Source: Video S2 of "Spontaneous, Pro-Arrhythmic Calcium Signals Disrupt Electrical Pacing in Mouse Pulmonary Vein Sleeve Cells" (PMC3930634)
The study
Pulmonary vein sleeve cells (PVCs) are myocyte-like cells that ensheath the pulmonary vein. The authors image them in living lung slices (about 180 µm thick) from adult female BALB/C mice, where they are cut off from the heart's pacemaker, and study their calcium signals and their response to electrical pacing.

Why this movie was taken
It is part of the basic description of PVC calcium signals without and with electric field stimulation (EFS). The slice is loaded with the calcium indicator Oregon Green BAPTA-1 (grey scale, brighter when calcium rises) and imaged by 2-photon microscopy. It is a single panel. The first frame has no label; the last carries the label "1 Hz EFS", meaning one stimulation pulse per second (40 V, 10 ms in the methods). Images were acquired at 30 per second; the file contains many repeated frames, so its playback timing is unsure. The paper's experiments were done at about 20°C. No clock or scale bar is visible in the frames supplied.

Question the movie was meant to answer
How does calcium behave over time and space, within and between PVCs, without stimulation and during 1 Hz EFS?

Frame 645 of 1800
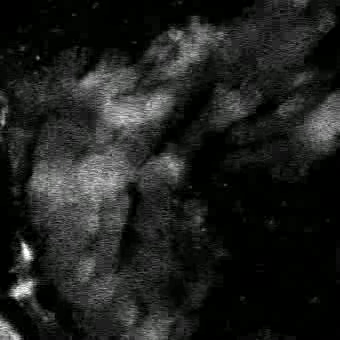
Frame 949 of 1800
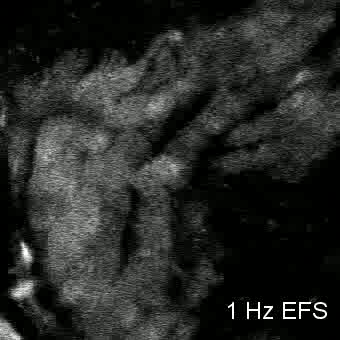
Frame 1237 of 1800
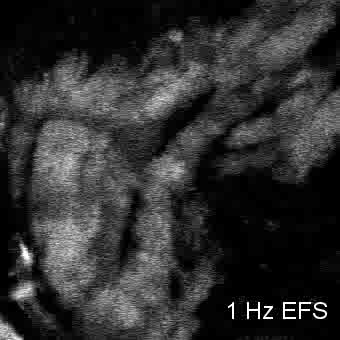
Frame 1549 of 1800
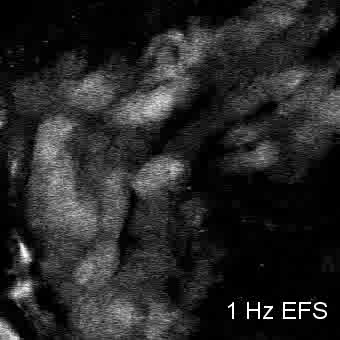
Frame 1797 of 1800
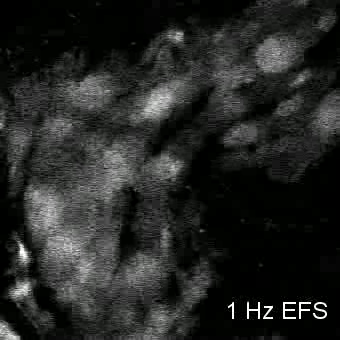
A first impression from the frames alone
A slow spontaneous site seems to fire earlier during pacing than at rest. Seen: unstimulated, the far upper focus lights as a compact zone (frames 25, 206, 329, 411) and recurs about every 2 s by my earlier estimate. During pacing the same compact zone is lit at 1219, 1386 and 1797, roughly 14 to 23 frames (0.5 to 0.8 s) after a shared rise. If the site takes part in the driven beat, pacing has shortened the interval to its next own release. Established: repeated action potentials can add calcium to the SR and so shorten the delay to a spontaneous wave. Inference: 1 Hz pacing may promote this site's ectopic release instead of suppressing it. The site does not fire after every beat.

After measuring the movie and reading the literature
Pacing first tames, then speeds, slow calcium sites
In this one slice of vein muscle, electrical pulses once a second first held one slow self-firing spot in step, but after about eight pulses it fired by itself between pulses about twice as often as at rest, and most other slow spots in the slice also became quicker to fire.

The cause of this effect cannot be tested here: one slice, one pacing run, no blocker, no load measurement, no recovery period. What can be counted is clear.

A slow site at the far upper end of the sleeve fired 15 times in 30 s of rest, at a median interval of about 2 s. With 1 Hz pulses it joined 7 of the first 8 beats and fired off-beat twice. In the last 19 beats it joined 10 and fired off-beat 18 times. These are waves: 15 of 17 measurable late ones crossed the zone with a delay like that at rest, while driven beats lit it at once. At least 7 of 20 began in isolation at the resting origin. A slow clock restarted by each beat predicts about 4 off-beat events, never more than 11 in 4000 runs; 20 were seen.

Of the first reader's three examples, two followed a beat the site had joined. The third (1219) followed a beat it missed, because it had just fired by itself. The overall reading still holds: the off-beat rate late in pacing is about twice the resting rate.

Other slow sites agree, less strongly. Chosen on one half of rest and compared with the other, the chance of firing 8-28 frames after the last release rose in 15/16, 13/14 and 10/11 sites in three draws, about threefold when pooled, and not yet in beats 1-8. The plain off-beat rate rose in only 10/16, 11/14 and 9/11, because driven beats use up part of the time. Fast sites did not gain in rate. Sites are spaced boxes, not outlined cells, and two of three hand-placed boxes by the focus did not rise.

The likeliest cause is calcium loading by paced action potentials. Wave size, wave transit and the post-beat floor gave no support for it. Noradrenaline released by the field pulses would look alike.

The source paper says spontaneous activity continues between pulses, but it does not compare it with rest or follow the train. It concludes that pacing dampens slow cells. Here that describes the first eight beats, not the last nineteen. Fig. S7A hints at a similar build-up; Figs 1A, 6C, S5C and 7C show clean pacing, so this is not universal. Stimulation raising wave frequency is known in rat PV cells (PMC5818479); the time course and the slow-site bias are what remain new. Longer trains at several rates, nifedipine, adrenergic blockers and the first waits after pacing stops would decide it.

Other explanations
1. Field pulses (40 V, 10 ms) release noradrenaline from nerve endings: about 25%. Slow build-up fits and PV tissue responds to it (PMC8773798). Cultured slice; no blocker used; untested.
2. Invasion by neighbours or ectopic action potentials as main cause: about 10%. Some events (1231, 1510, 1699) have active neighbours and 2 of 17 were near-synchronous; at least 7 of 20 start alone, and off-beat phases have no synchronous spike.
3. Time, laser, heating or field damage: about 7%. Rest is flat or slightly falling over 30 s; pacing-specific heating or damage is untested.
4. Clock reset only: under 2% at the focus (3.8 expected, 20 seen). It was not rejected at 1 of 10 other slow sites.
5. Detection or display artefact: under 2%. Late events number 27-30 at every threshold.

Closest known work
Nearest opened: PMC5818479 (passages). Isolated rat PV myocytes; a calcium-loading stimulation protocol went with 48.8 waves per 90 s against 5.5 in intact cells. Same: stimulation raises PV wave frequency. Left as new: the beat-by-beat time course in intact mouse sleeve, capture then escape, and the gain at slow rather than fast sites.
PMC6062622 (passages): rat trabeculae on caffeine with or without isoproterenol; diastolic waves follow beats and fade when pacing stops. Ventricle, needs drugs.
PMC3429053 (passages): atrial model; local waves resist pacing, no gradual speeding.
PMC8773798 (passages): review citing pacing- and nerve-triggered activity in PV (Patterson 2005, 2006; Honjo 2003; Takahara 2011). These originals and Logantha 2010 were not opened.
PMC6628582 (abstract only): model, raised cell calcium gives rhythmic release.

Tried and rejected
Rejected: clock-reset and free-running nulls at the focus; choosing slow sites by chance (split-half rest); splice at the label (waves continue across 898-904); drift; threshold choice.

Went against the reading:
- Uncorrected off-beat rate rose in only 10/16, 11/14, 9/11 slow sites.
- One of 10 slow sites did not beat its reset null.
- In a narrower 8-20 frame window some slow sites did not quicken or slowed.
- Of three hand-placed boxes beside the focus, two fired off-beat at a lower raw rate late than at rest (5 in 595 frames v 11 in 945; 10 v 21) and one rose.
- No change in floor, peak size or transit.
- Short waits followed missed beats as well as joined ones, and the shortest followed missed ones.
- Two short resting intervals exist.
- My earlier statement that fast sites are unchanged was too firm: their rate falls slightly or stays level.
A check was a script error and gave no result.

